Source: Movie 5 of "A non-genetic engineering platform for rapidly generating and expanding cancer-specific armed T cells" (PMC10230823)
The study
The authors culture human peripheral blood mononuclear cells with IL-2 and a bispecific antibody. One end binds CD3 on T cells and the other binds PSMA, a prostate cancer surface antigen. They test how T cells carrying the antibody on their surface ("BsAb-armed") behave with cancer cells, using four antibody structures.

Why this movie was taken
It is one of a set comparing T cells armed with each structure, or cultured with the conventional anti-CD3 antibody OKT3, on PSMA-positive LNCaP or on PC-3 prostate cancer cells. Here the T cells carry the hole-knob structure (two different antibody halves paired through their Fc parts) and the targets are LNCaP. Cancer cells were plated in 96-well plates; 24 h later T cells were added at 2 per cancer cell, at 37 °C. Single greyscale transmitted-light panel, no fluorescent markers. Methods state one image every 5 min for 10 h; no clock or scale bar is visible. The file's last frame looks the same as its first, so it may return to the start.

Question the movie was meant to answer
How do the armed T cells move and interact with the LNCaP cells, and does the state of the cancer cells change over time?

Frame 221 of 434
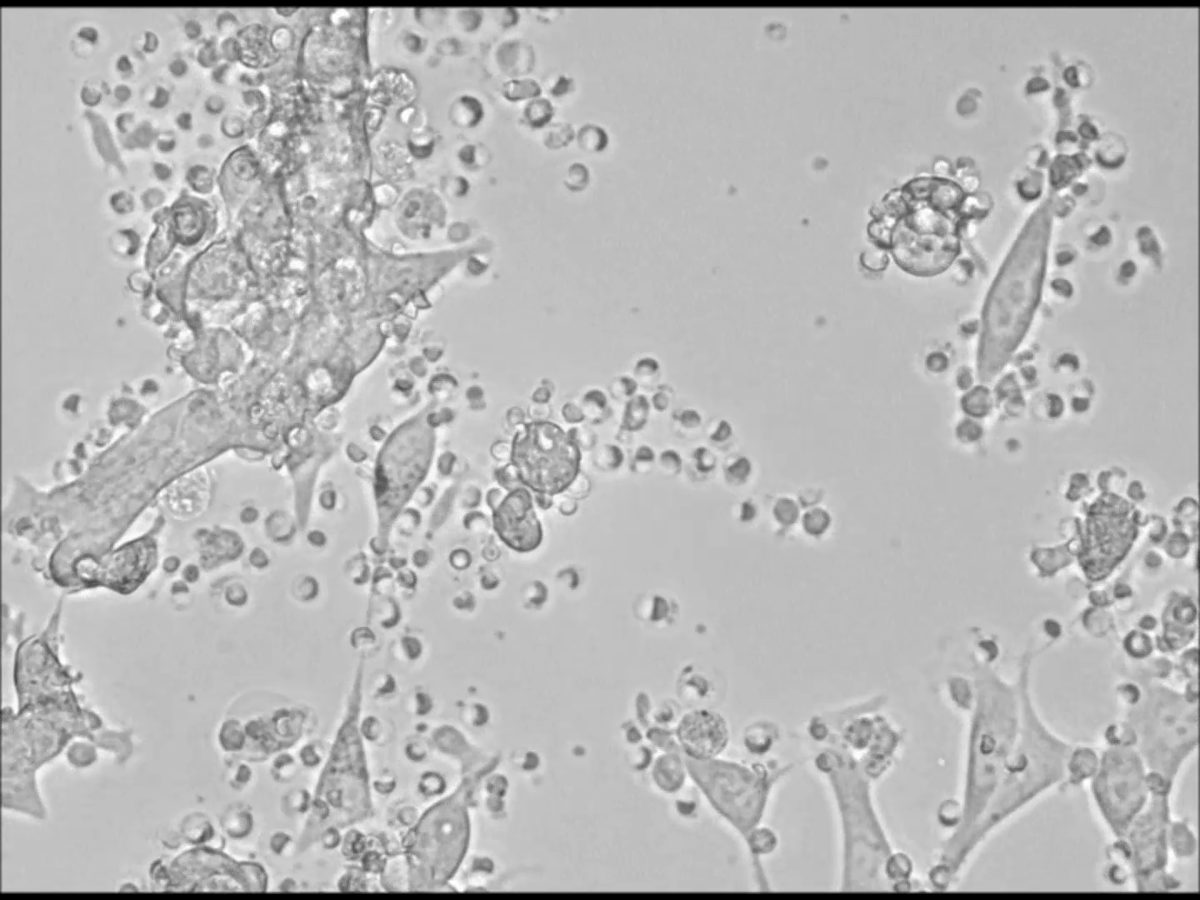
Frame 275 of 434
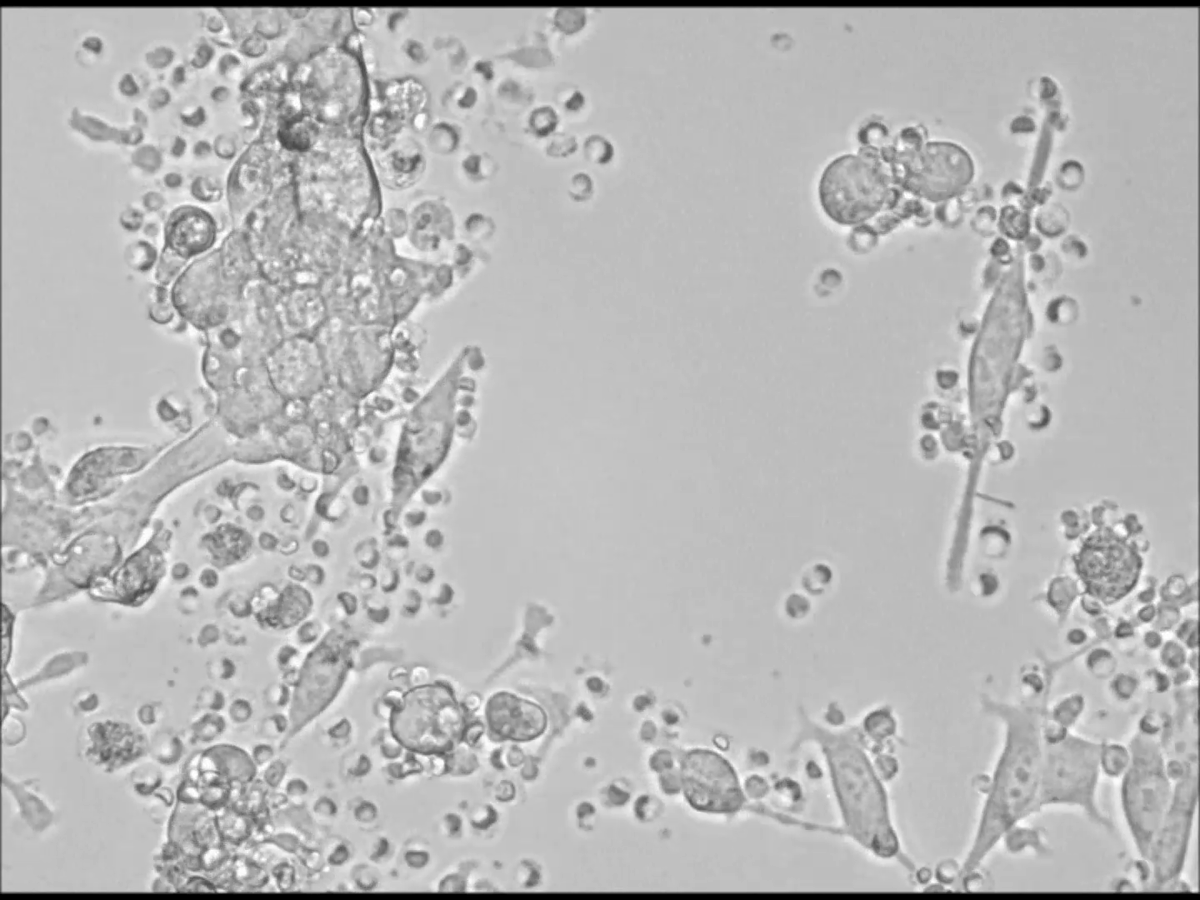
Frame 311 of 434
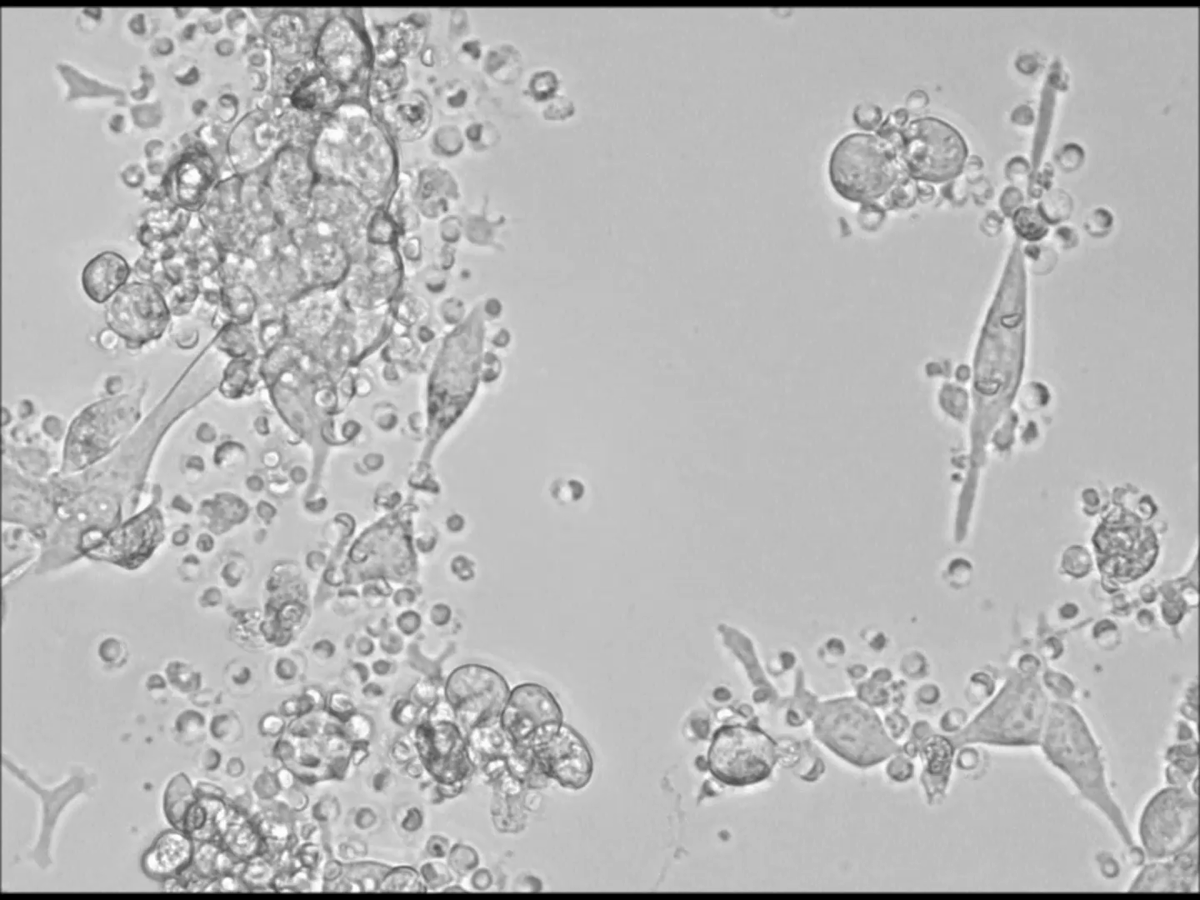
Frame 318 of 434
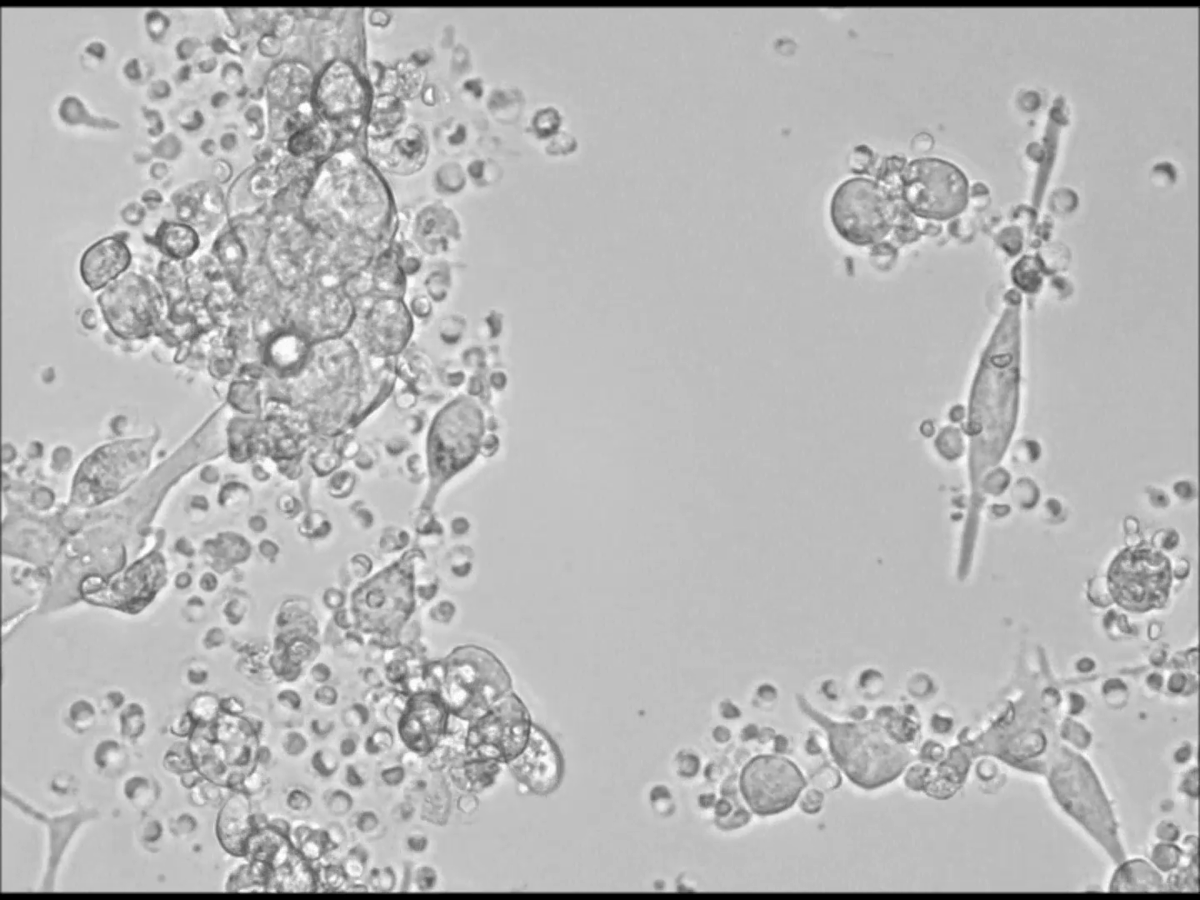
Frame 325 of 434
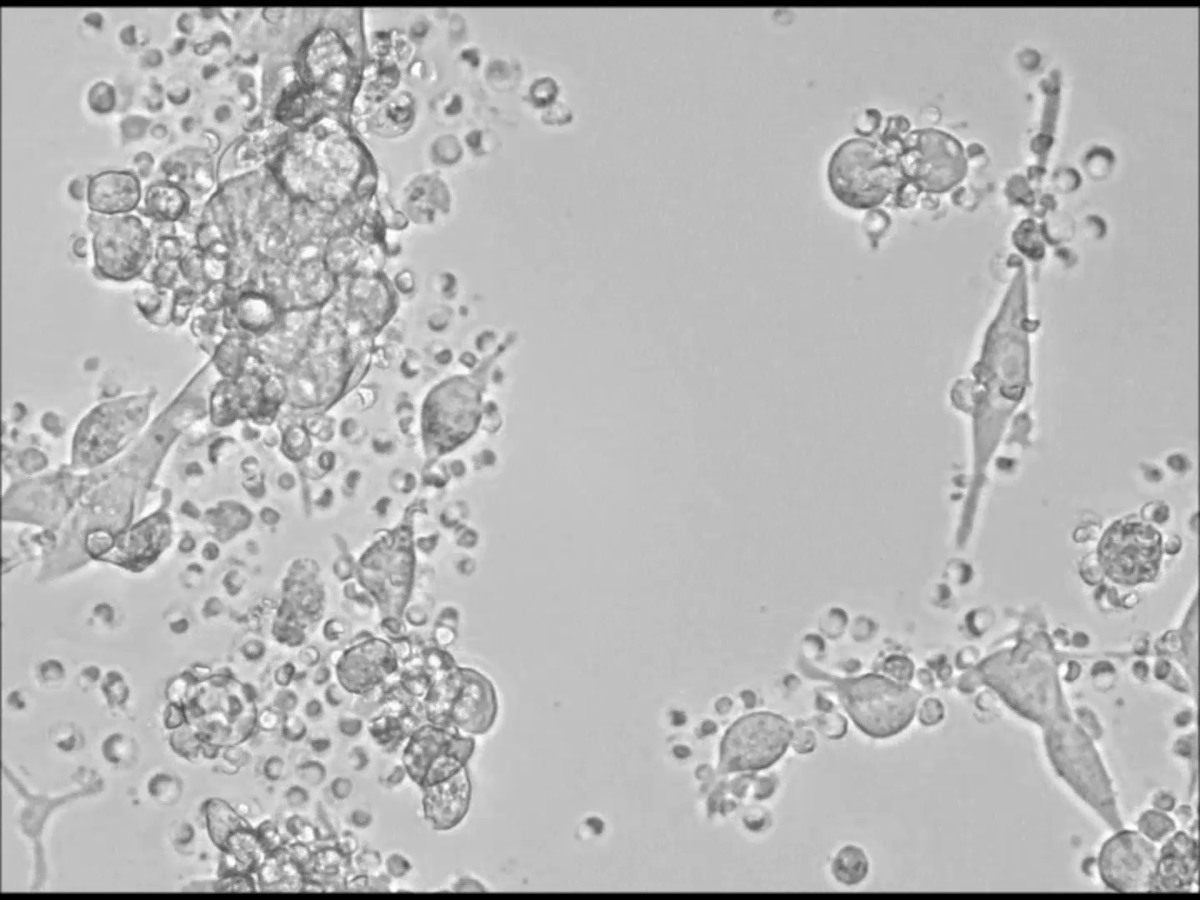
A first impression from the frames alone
Two end states of dead targets: smooth balloons that last for hours and granular ghosts that appear within one interval. The upper corpse grows smooth, sharply bounded balloons by about frame 235 and still has such spheres near frame 420, roughly 4 h later at the stated 5-min interval. Other dying cells turn abruptly into pale granular ghosts that have lost their refractile edge. The notes read ballooning as membrane failure, but a sharp refractile boundary kept for hours suggests the balloon membrane is still sealed to large molecules and final rupture is delayed or absent. In other work, plasma membrane rupture after death is an active step that needs NINJ1, and cells lacking it stay ballooned. A guess is that targets differ in rupture machinery or in whether perforin or apoptosis dominated. This would matter for danger-signal release after T cell killing.

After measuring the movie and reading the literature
Dead-cell balloons last hours, then some empty
In films of T cells attacking cancer cells, one smooth balloon-like sphere lasted almost five hours, but the few bodies followed to a pale ghost were round or dense first, so balloon and ghost look like stages rather than two separate fates.

No test of death, permeability or mechanism is possible here: the film has no dye. What follows is about shape and contrast.

The first reader saw one killed LNCaP cell with smooth balloons lasting hours and others that were pale granular ghosts, and proposed two end states.

The lasting balloon is real, in one case. Steps are 5 min. The upper cell rounds under T cells; its left sphere, seen in every image from 61 to 119, lasts about 4 h 50 min. The automatic tracker switched to the neighbouring sphere, so this rests on the eye. Its measured interior varied from -9 to -25 grey levels against background in 12 images, so I do not claim constancy.

The sibling sphere had a different course. It broke up, and one lobe went from -17.7 to about +2 in one step while keeping a dark outline. Two later readings were dark again, where other bodies overlap it. If contrast tracks contents, a crisp outline does not show that a balloon is sealed; that link is untested.

Conversion was seen best in Movie 4, in 2 of 2 touching targets chosen because they convert. The lower, sharp-edged for about 2 h 45 min, lost its edge within two images (23, 13.5, 4) while its neighbour stayed at 44 to 40.5 in the same images; the neighbour, already dense, followed 15-20 min later. Interior brightness did not fall cleanly, and edge values partly rebound with focus. In Movie 5, one dense corpse became a granular disc over images 100-103, and the lower ghost that 'appears' at image 106 is probably that disc moved. No smooth sphere in Movie 5 was seen to become a granular ghost, and at least two rounded cells stayed smooth to image 116.

I favour one sequence with variable delay, at about 65%. It is known: dying LNCaP cells show persistent blebs and swelling before rupture, human T cells cause delayed secondary necrosis, and apoptotic bodies lyse after hours. What is left as new is the setting. Late rupture is thus plausible; for the longest-lived sphere, late, never, and simply a rounded living cell cannot be told apart. The NINJ1 and perforin ideas are untested. Balloons also appear in the file labelled PC-3, which the paper says was not attacked, so they need not mark directed killing; some file labels look doubtful.

The paper's text, Fig. 3 and supplement text do not describe corpse stages.

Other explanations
1. Two separate fates set by NINJ1, or by perforin versus apoptosis (about 10%). For: 1 sphere lasts to the end and 2 or more rounded cells stay smooth. Against: 2 of 2 conversions in Movie 4. Mechanism untested: no NINJ1, caspase or dye readout.
2. The durable spheres are rounded cells, perhaps alive, and not corpses at all, so they say nothing on rupture (about 20%). For: cell-sized (radius about 32-36 px where the fit is good), dark, textured. Against: no respreading in 4 h 50 min and the sibling breaks up; neither proves death.
3. The two upper spheres are two cells or a division product, not balloons of one cell. Compatible with 1, 2 or the main account; nuclei are not resolved. 
4. Focus or debris artefact (about 5%). Real in images 117-119 and part of the Movie 4 fluctuations; the lower-edge drop with a steady neighbour in the same images argues against it. Debris replacement is excluded for the upper sphere by eye, and is likely for the lower ghost at image 106.

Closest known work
Nearest: PMC6994697 (opened, passages). LNCaP and other prostate cells, label-free: persisting large blebs and swelling then rupture; also post-apoptotic bodies that crack in secondary necrosis. Same cell line and sequence; drugs, not T cells.
PMC9043813 (opened, passages): human CTLs cause apoptosis, then sudden secondary necrosis, or primary necrosis, in single targets. Same delayed step; leukaemia targets with a reporter.
PMC12401683 (opened, passages): apoptotic bodies last about 3-6 h; NINJ1 regulates their lysis. Same time scale; macrophages.
PMC9754625 (opened, passages): NINJ1 loss or glycine sustains ballooning in pyroptosis; not tested here.
PMC5752838 (review, opened, passages). PMC10657445: search abstract only.
Left as new: only the example of antibody-armed T cells on LNCaP.

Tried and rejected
Circle tracking: by about image 68 it had moved to the sibling sphere and returned to the left one only at about image 109, so it is not evidence of continuity. Hand-seeded measurement replaced it, on selected images. Interior brightness in Movie 4 gave no clean loss. No counts per movie were made. Wanted but impossible from this file: dye entry, large dextran, protein loss, caspase, NINJ1 manipulation, resolved nuclei. No further tool call was made after the check, to keep the remaining budget for filing. Searches found no paper on balloon lifetime after bispecific T cell attack; that is a limited search.

